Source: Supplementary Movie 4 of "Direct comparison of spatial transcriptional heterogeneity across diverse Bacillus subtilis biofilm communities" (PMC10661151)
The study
The authors compare gene expression between surface-associated communities of the bacterium Bacillus subtilis (strain NDmed): colonies and swarms on agar, floating pellicles, and submerged biofilms at the bottom of liquid wells. They use RNA-seq on separately collected populations, then follow fluorescent reporters of chosen genes by time-lapse confocal microscopy.

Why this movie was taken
To follow two carbon metabolism genes in a submerged biofilm. Strain GM3900 carries two transcriptional reporters: mCherry (red) for the cggR-gapA operon, used in glycolysis, and Gfp (green) for gapB, used in gluconeogenesis. Colour reports promoter activity, so cells expressing neither may be invisible. Static culture in a microplate well at 30 °C, in defined medium with glucose as the main text describes. Each frame is a 3D projection (Imaris) of a confocal stack inside a box with grid walls; the well bottom should be at the base of the box. One image every 90 min; the printed clock (h:min:s) runs from 0 to about 70.5 h. Scale bar 30 µm.

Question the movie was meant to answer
When and where in the developing biofilm is each reporter expressed, and how do the two relate in space and time?

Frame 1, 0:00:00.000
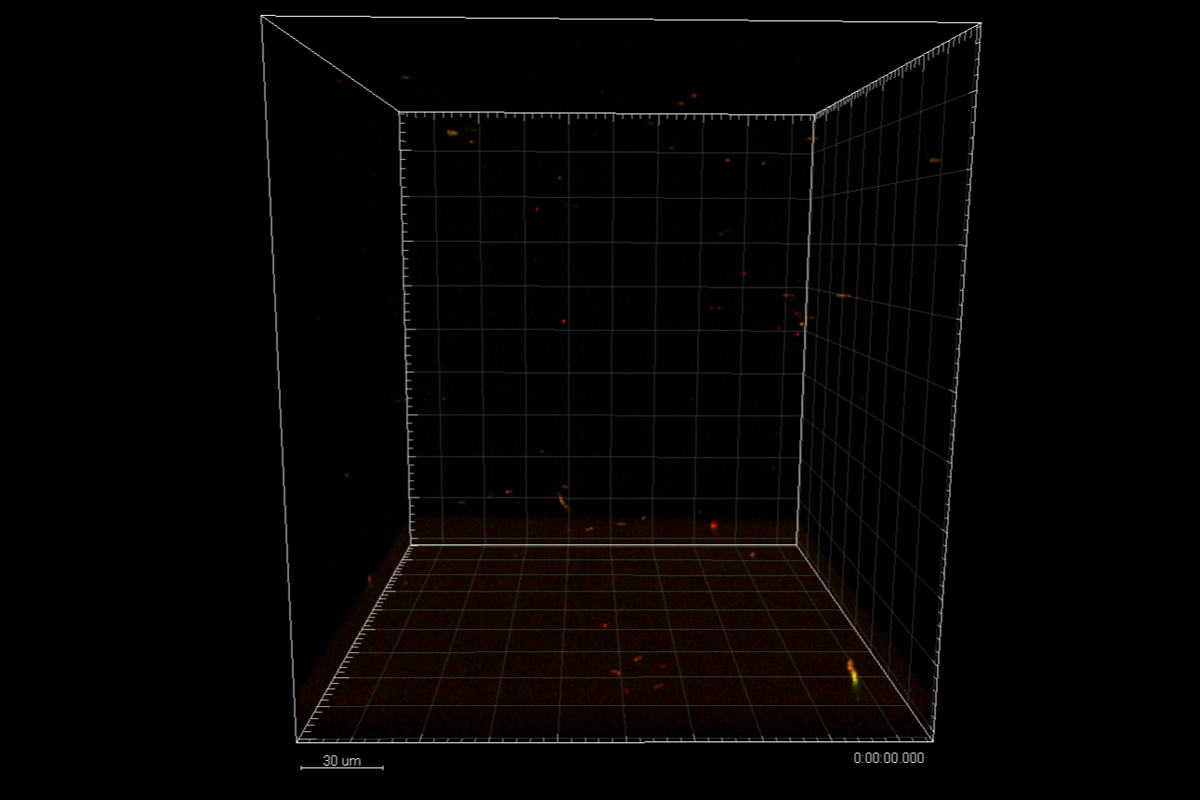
Bacillus subtilis is just beginning to colonise this well: single cells and short chains lie near the base or hang in the liquid above, with no biofilm yet. In this species, founder cells typically divide into chains and matrix-bound communities whose glucose and oxygen supplies change as they thicken.

The two reporters follow opposite directions of carbon flow through the same metabolic step. GapA, the glycolytic GAPDH, is induced when glucose-derived fructose-1,6-bisphosphate inactivates the repressor CggR. GapB runs the reverse reaction for gluconeogenesis, and CcpN represses its gene while glucose is available. One cell should therefore favour one promoter at a time, and the movie asks whether the population switches together as glucose runs out or divides into zones.

Most visible cells carry mCherry, consistent with glycolysis on fresh glucose. Several also carry Gfp, most strongly part of one bright chain or small cluster near the base. Because these proteins can outlast promoter activity, that overlap may be Gfp inherited from the inoculum, though weak current gapB expression is possible. Short horizontal dashes among the suspended cells may be swimmers caught mid-scan. The faint, even haze at the base is probably background, and non-expressing cells would be missed.

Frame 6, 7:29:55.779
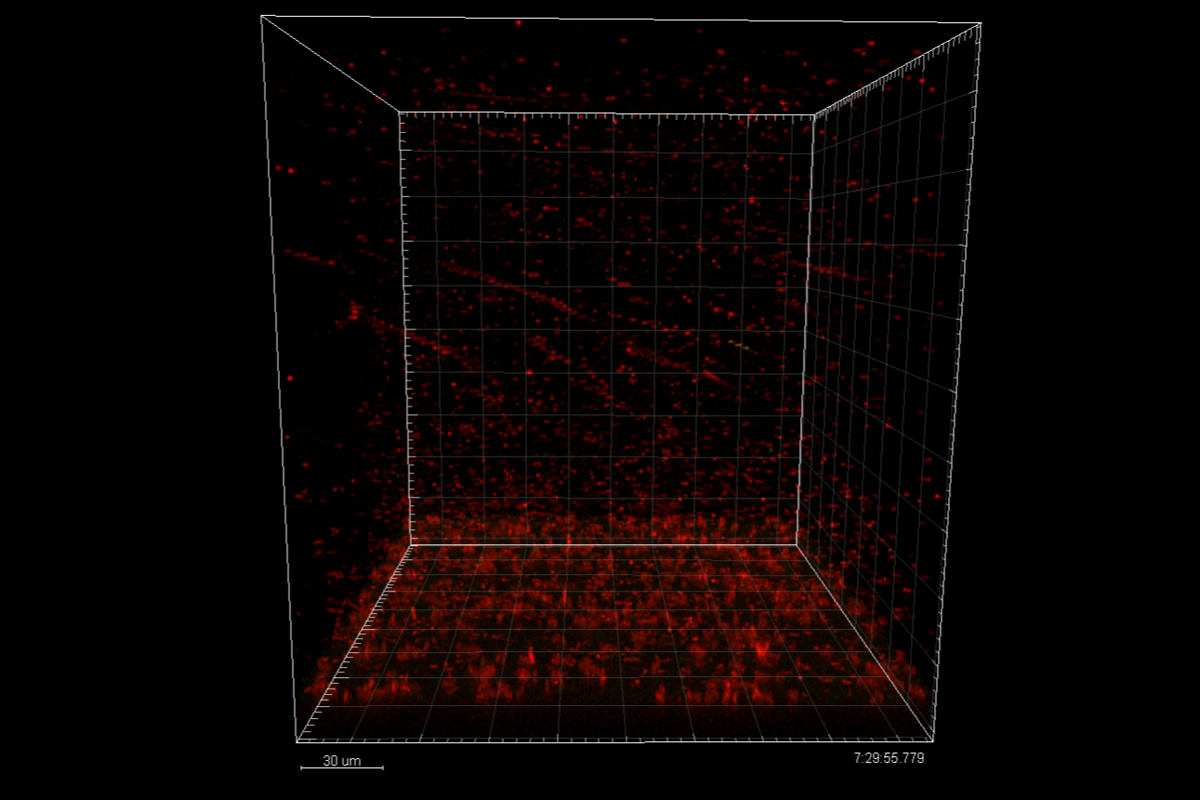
The population is growing on glucose and changing from scattered suspended cells into a surface community. mCherry-positive cells first multiply through the liquid, clearly by 3 h, while the base stays sparse until about 4.5 h. Patches then appear on the base by 6 h and merge into a nearly continuous carpet by 7.5 h, with suspended cells now densest just above it. That late jump probably combines division in place with settling and attachment from the liquid.

Almost every visible cell now reports cggR-gapA alone, as expected if glycolytic intermediates keep CggR inactive and CcpN silences gapB. Mixed mCherry/Gfp cells are still present at 3 h but become rare as numbers rise. This supports Gfp carried over from the inoculum and diluted by division, although a few Gfp-positive cells remain. Cells at the base and in the liquid do not yet differ in promoter choice. The long stepped streaks in the liquid may be drifting chains or cells moving during the scan.

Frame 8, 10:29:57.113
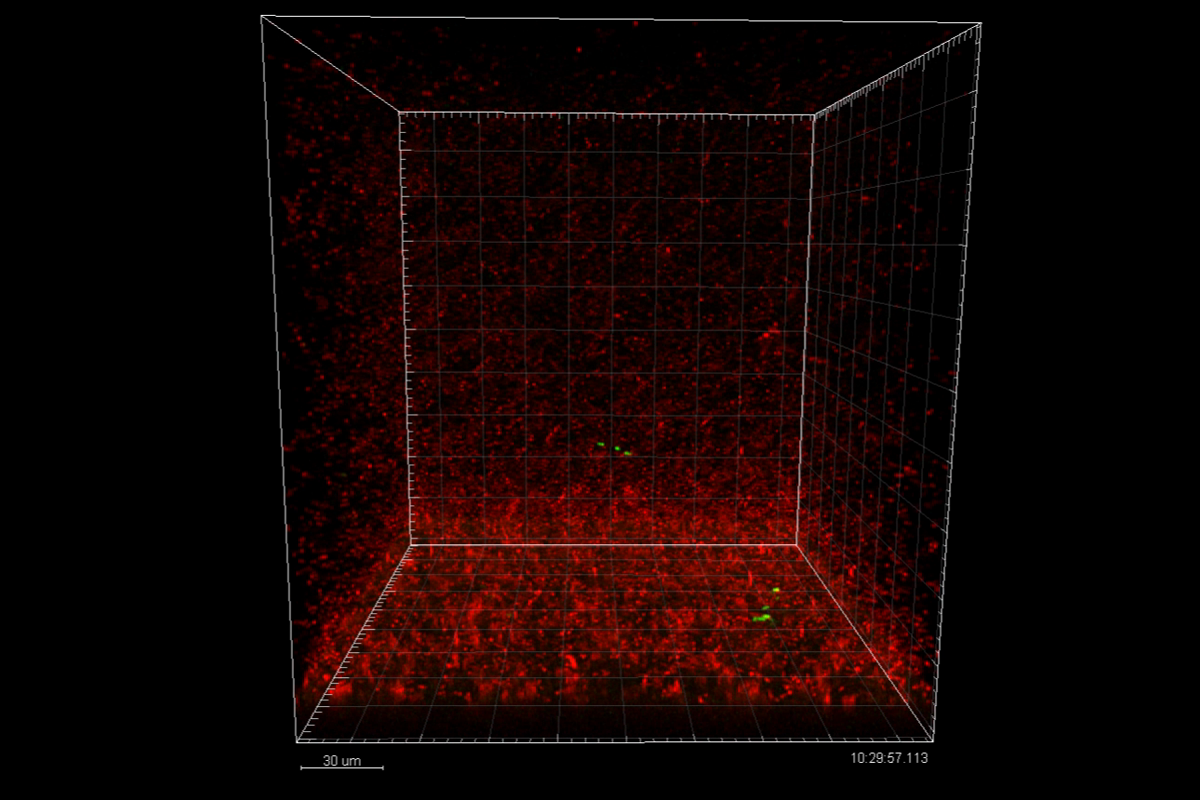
The population is still growing on glucose, now mostly by adding cells above the carpet. The base layer closes its gaps by 9 h, and by 10.5 h mCherry-positive cells crowd the liquid to the top of the imaged volume, densest near the base. Division probably drives most of this increase, with cells also leaving or joining the carpet. Nearly all visible cells, attached or suspended, still report cggR-gapA, so glycolytic flux probably persists throughout and no metabolic zones have formed.

A few cells depart from that state. At 10.5 h a small group near the base and a row of spots in the liquid carry strong Gfp with little mCherry, whereas only a few small, weaker Gfp spots were visible at 9 h. Dilution of inherited Gfp alone does not readily explain such bright cells. They may be rare cells that have derepressed gapB, or non-dividing cells that kept old Gfp and drifted into view. The row could be a chain, or one moving cell caught in successive slices.

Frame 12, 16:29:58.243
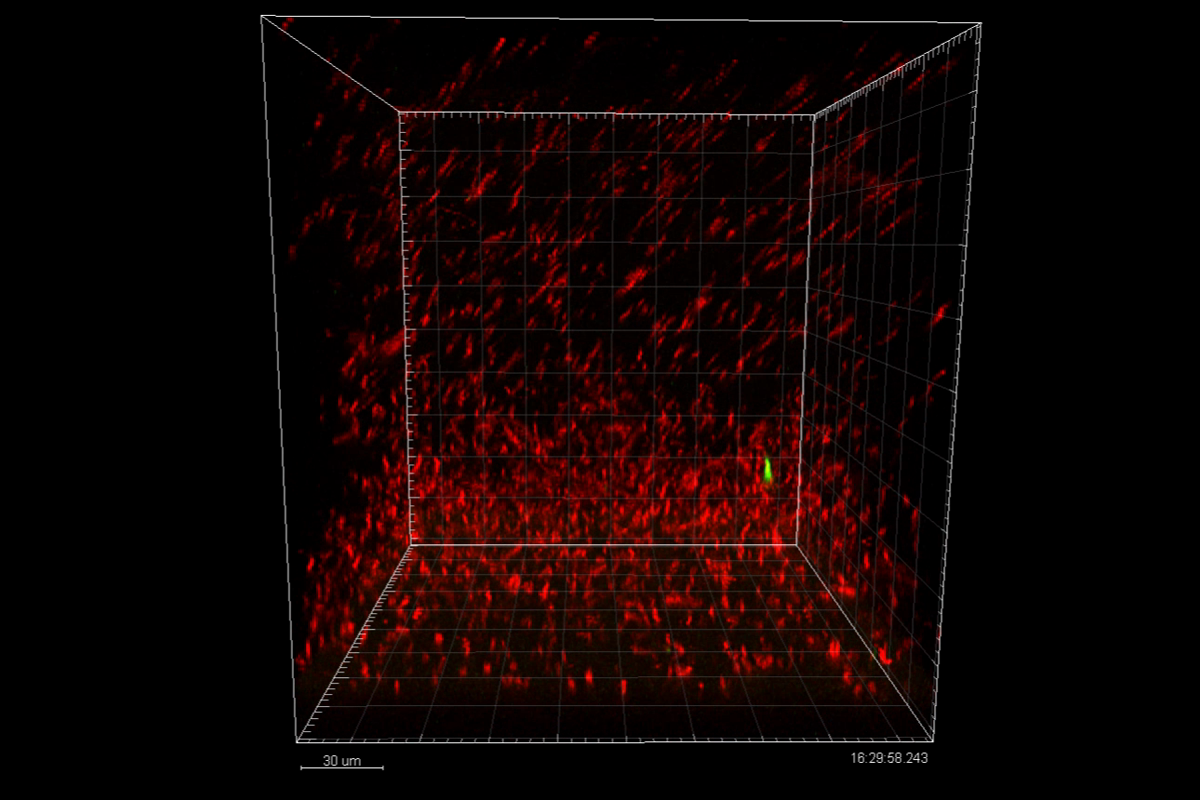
The mCherry-positive carpet is thinning while the population as a whole has not switched to gluconeogenesis. mCherry-positive cells still cover the base densely at 12 to 13.5 h, begin to thin by 15 h, and by 16.5 h stand apart with dark gaps between them, about half as many as at 13.5 h. Suspended mCherry signal instead keeps rising to a peak at 15 h before it falls, so the decline starts at the base. Residents may have detached, or may remain but unseen because cggR-gapA activity has fallen and division has diluted their mCherry. The second is plausible, because in a companion movie of the same parent strain with Gfp labelling the whole population, the attached layer stays continuous over comparable hours. Low oxygen could also slow mCherry maturation.

Suspended cells also seem to be losing motility. Scattered dots give way to elongated streaks, nearly twice as long by 15 h, and by 16.5 h those in the upper liquid share one slant, which suggests passive drift in a common current during the scan. Oxygen shortage, which stops swimming in this species, is one possible cause. Swimmers caught repeatedly may have inflated earlier counts.

gapB remains confined to rare cells. The 10.5 h Gfp-bright cells are gone by 12 h, and isolated bright ones appear from 13.5 h, initially with mCherry too. Falling mCherry without rising Gfp argues against a general gluconeogenic switch yet.

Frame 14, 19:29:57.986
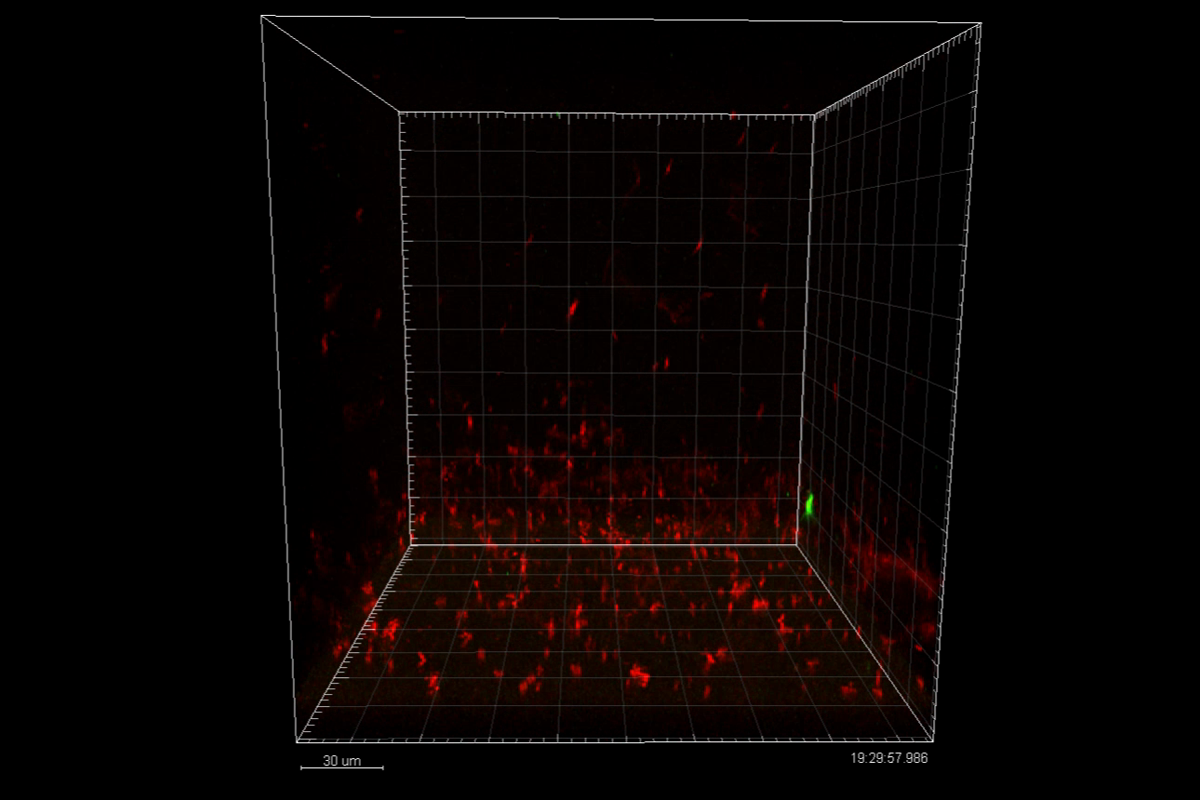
The glycolysis-reporting population is collapsing, fastest in the liquid. Crowded suspended mCherry-positive cells have mostly vanished by 18 h, and by 19.5 h only scattered ones remain. The layer just above the base dims and thins more gradually, while separate cells and small clumps persist on the base.

Glucose exhaustion would lower fructose-1,6-bisphosphate and let CggR shut the operon. Because mCherry is usually stable, though, promoter shutdown alone should not erase so many cells within 90 min unless they also divide or lose the protein. Settling is an incomplete explanation, since the base gains no matching crowd. Cells may therefore have left the imaged volume, perhaps toward oxygen at the air–liquid interface, or lysed. Dim signal among the brighter cells near the base suggests some remain but are fading.

gapB still shows no general induction. One compact Gfp-bright object near the base lacks obvious mCherry; it appears broader at 18 h and smaller again at 19.5 h, so it gives no evidence of a growing gluconeogenic cluster.

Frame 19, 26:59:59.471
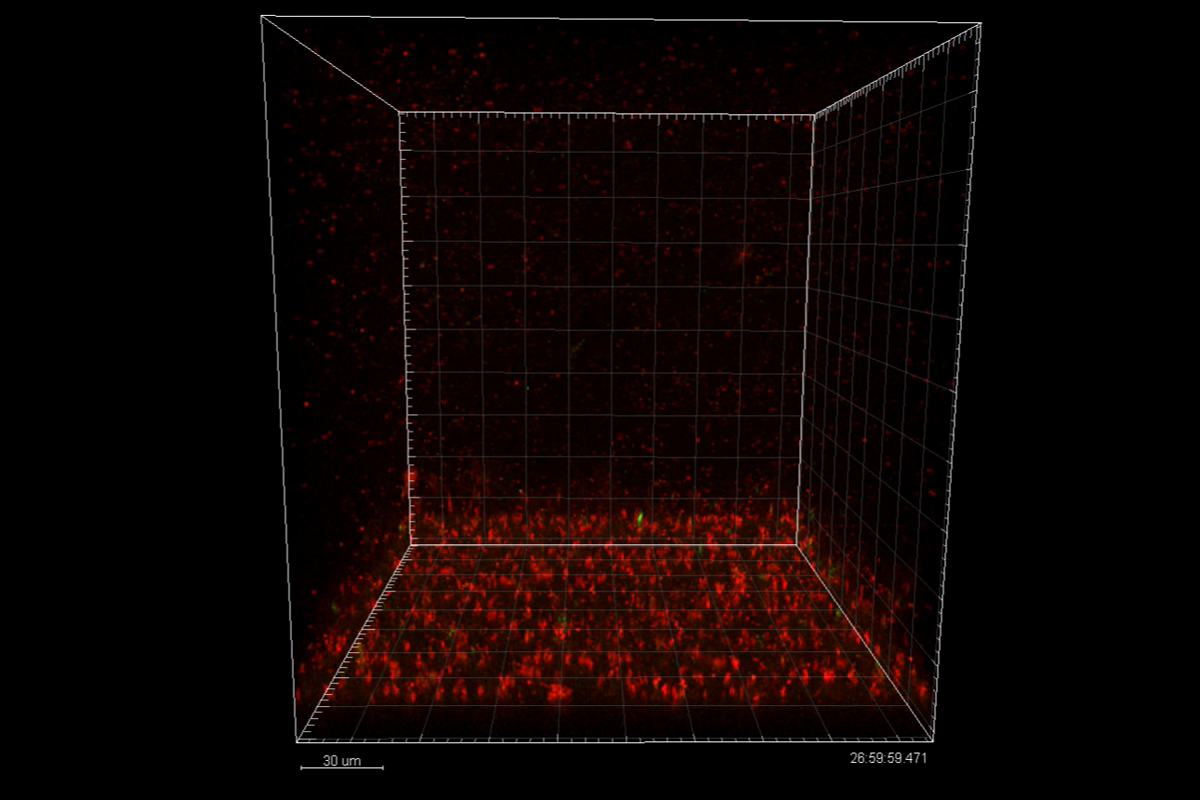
The glycolysis-reporting population is rebuilding on the base. Attached mCherry-positive cells are sparsest at about 21 h, then fill the gaps from 22.5 h and form a dense, thin carpet by 27 h. Dim mCherry-positive loops and tufts, probably folded cell chains, hang just above the base at 22.5–24 h and have mostly gone by 27 h; chains expressing the matrix gene tapA form similar loops in a companion movie, but here their matrix state is unknown. Short, dim mCherry-positive dots also become more numerous in the liquid, probably single cells. Division on the base, settling from above, chains attaching, or renewed cggR-gapA activity in unseen residents could each contribute. This recovery argues against the glucose exhaustion I raised earlier: the 16.5–21 h decline was temporary, and enough glycolytic flux probably remains to keep CggR inactive, although stable mCherry carried by settling cells could mimic this.

gapB is still not generally induced. A few intensely Gfp-positive objects sit near the base from 21 to 24 h. At 25.5 h two dotted Gfp rows cross the liquid, either chains or moving cells caught in successive slices, and they are gone by 27 h. Faint Gfp spots now scattered through the carpet could be early derepression, but are too weak to call a switch.

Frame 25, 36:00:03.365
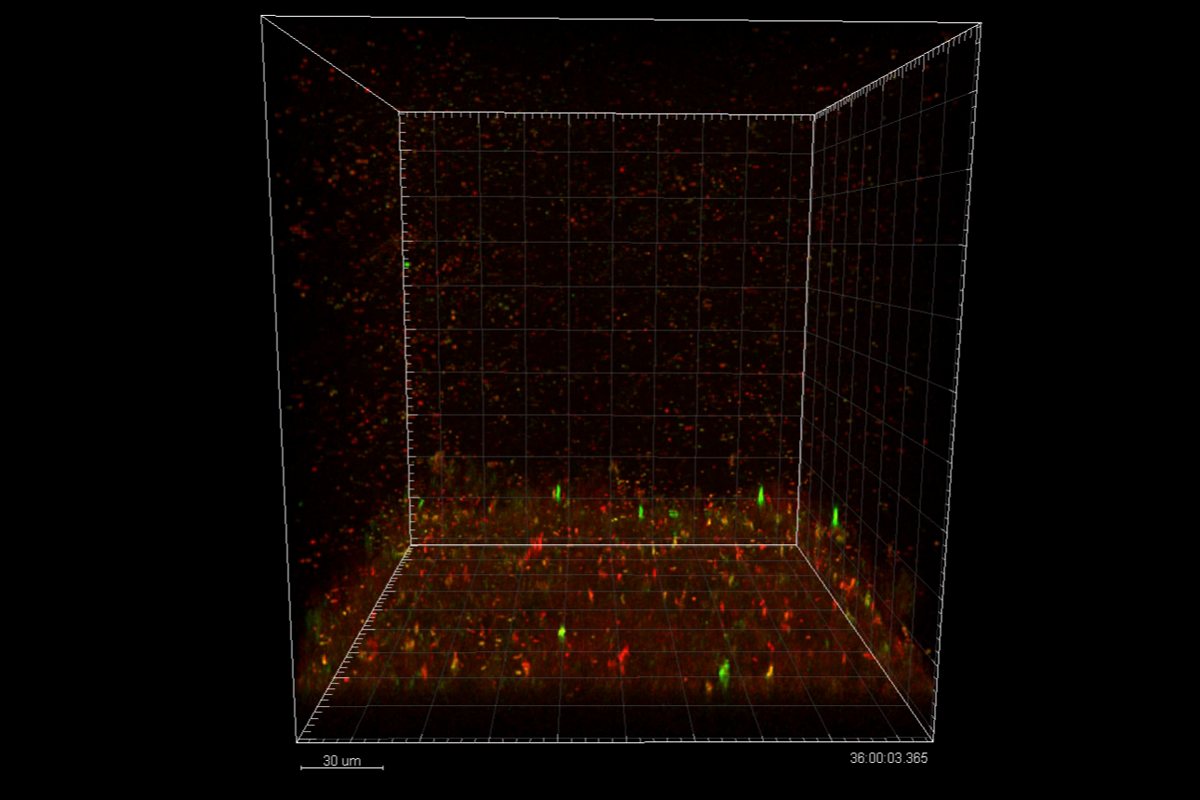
The biofilm is beginning a patchy shift from glycolysis toward gluconeogenesis. The mCherry-positive carpet persists to 28.5 h; by 30 h its bright cells have roughly halved, exposing a dim mCherry-positive haze that was already beneath them and hardly changes. From 31.5 h, cells carrying both reporters become common on and just above the base, and fuzzy clumps just above it, probably tangled chains, carry both too. By about 34.5–36 h weaker mixed cells also spread through the liquid. This supports the early derepression suspected at 27 h.

Falling glucose would let CggR shut cggR-gapA and relieve CcpN repression of gapB. Overlap need not mean both promoters are active, since stable mCherry can persist in cells newly making Gfp. Many cells remain mainly mCherry-positive, so the switch is incomplete. The haze could be dim, crowded cells or protein released by lysis.

Several intensely Gfp-positive objects near the base hold position for hours, one from 27 h, without visibly spreading. They are probably attached, slowly dividing or non-dividing cells; the bright groups at 28.5 h were transient.

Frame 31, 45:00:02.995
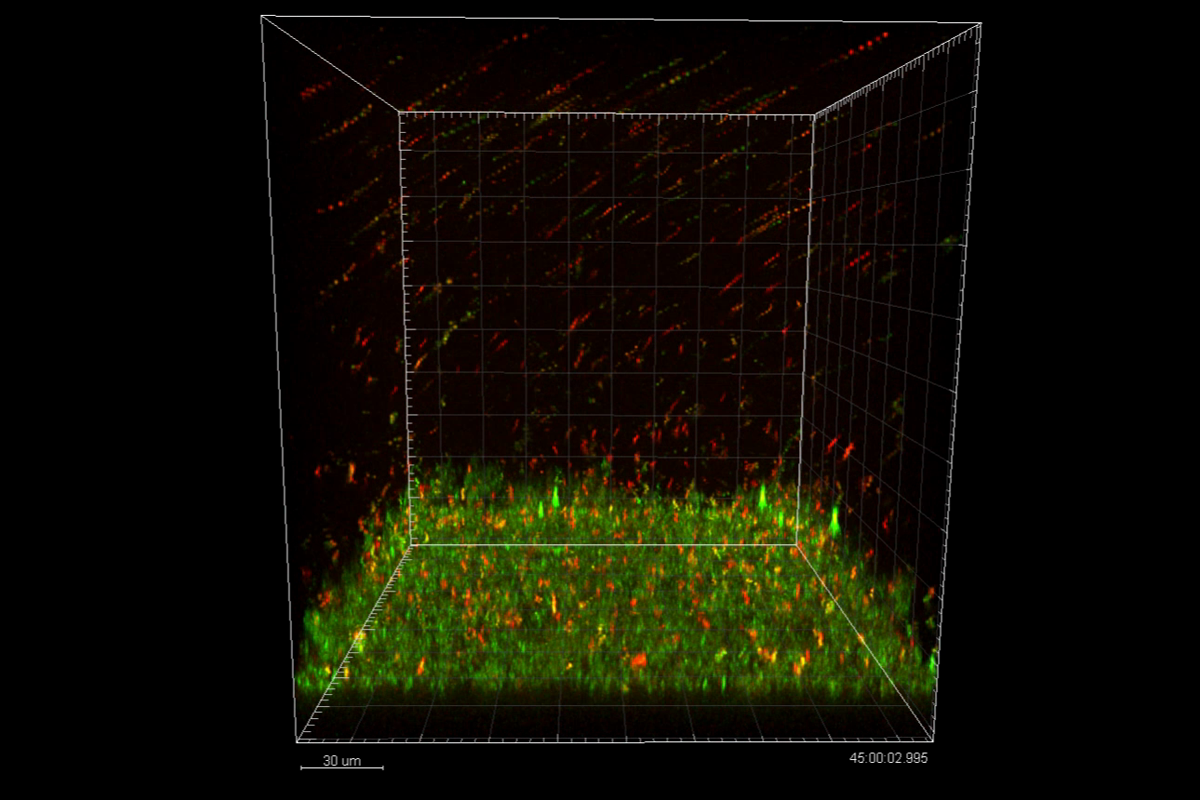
The biofilm is now making its general switch toward gluconeogenesis, with residents adding Gfp rather than trading one reporter for the other. From 36 to 40.5 h the patchy mixture deepens, as cells carrying both reporters rise from about a third to over half of the distinct cells on the base. By 42 h Gfp spreads through the dim resident layer and then climbs several-fold by 45 h across the whole base, while the layer's dim mCherry stays nearly level. Probably glucose has run low, relieving CcpN repression of gapB while residents turn to secreted products such as acetate; the level mCherry could be old protein in slowly dividing cells or residual cggR-gapA activity. Because Gfp fills the former haze, that haze was probably dim, crowded living cells rather than lysis debris.

The switch is not uniform. Separate mCherry-bright cells, scarce at 40.5–42 h, roughly triple by 45 h among the Gfp-positive majority and gather just above the biofilm. Retained mCherry alone poorly explains this increase; renewed cggR-gapA expression, arrivals from the liquid, or returning oxygen improving maturation of both proteins could.

Suspended cells do not lag at first: by 40.5 h most carry both reporters while drifting in parallel streaks. They thin out by 42 h, and those that return by 45 h are mostly mCherry-positive, so probably a different set of cells. The fixed Gfp-bright objects along the back persist without visibly spreading, so they did not seed the switch.

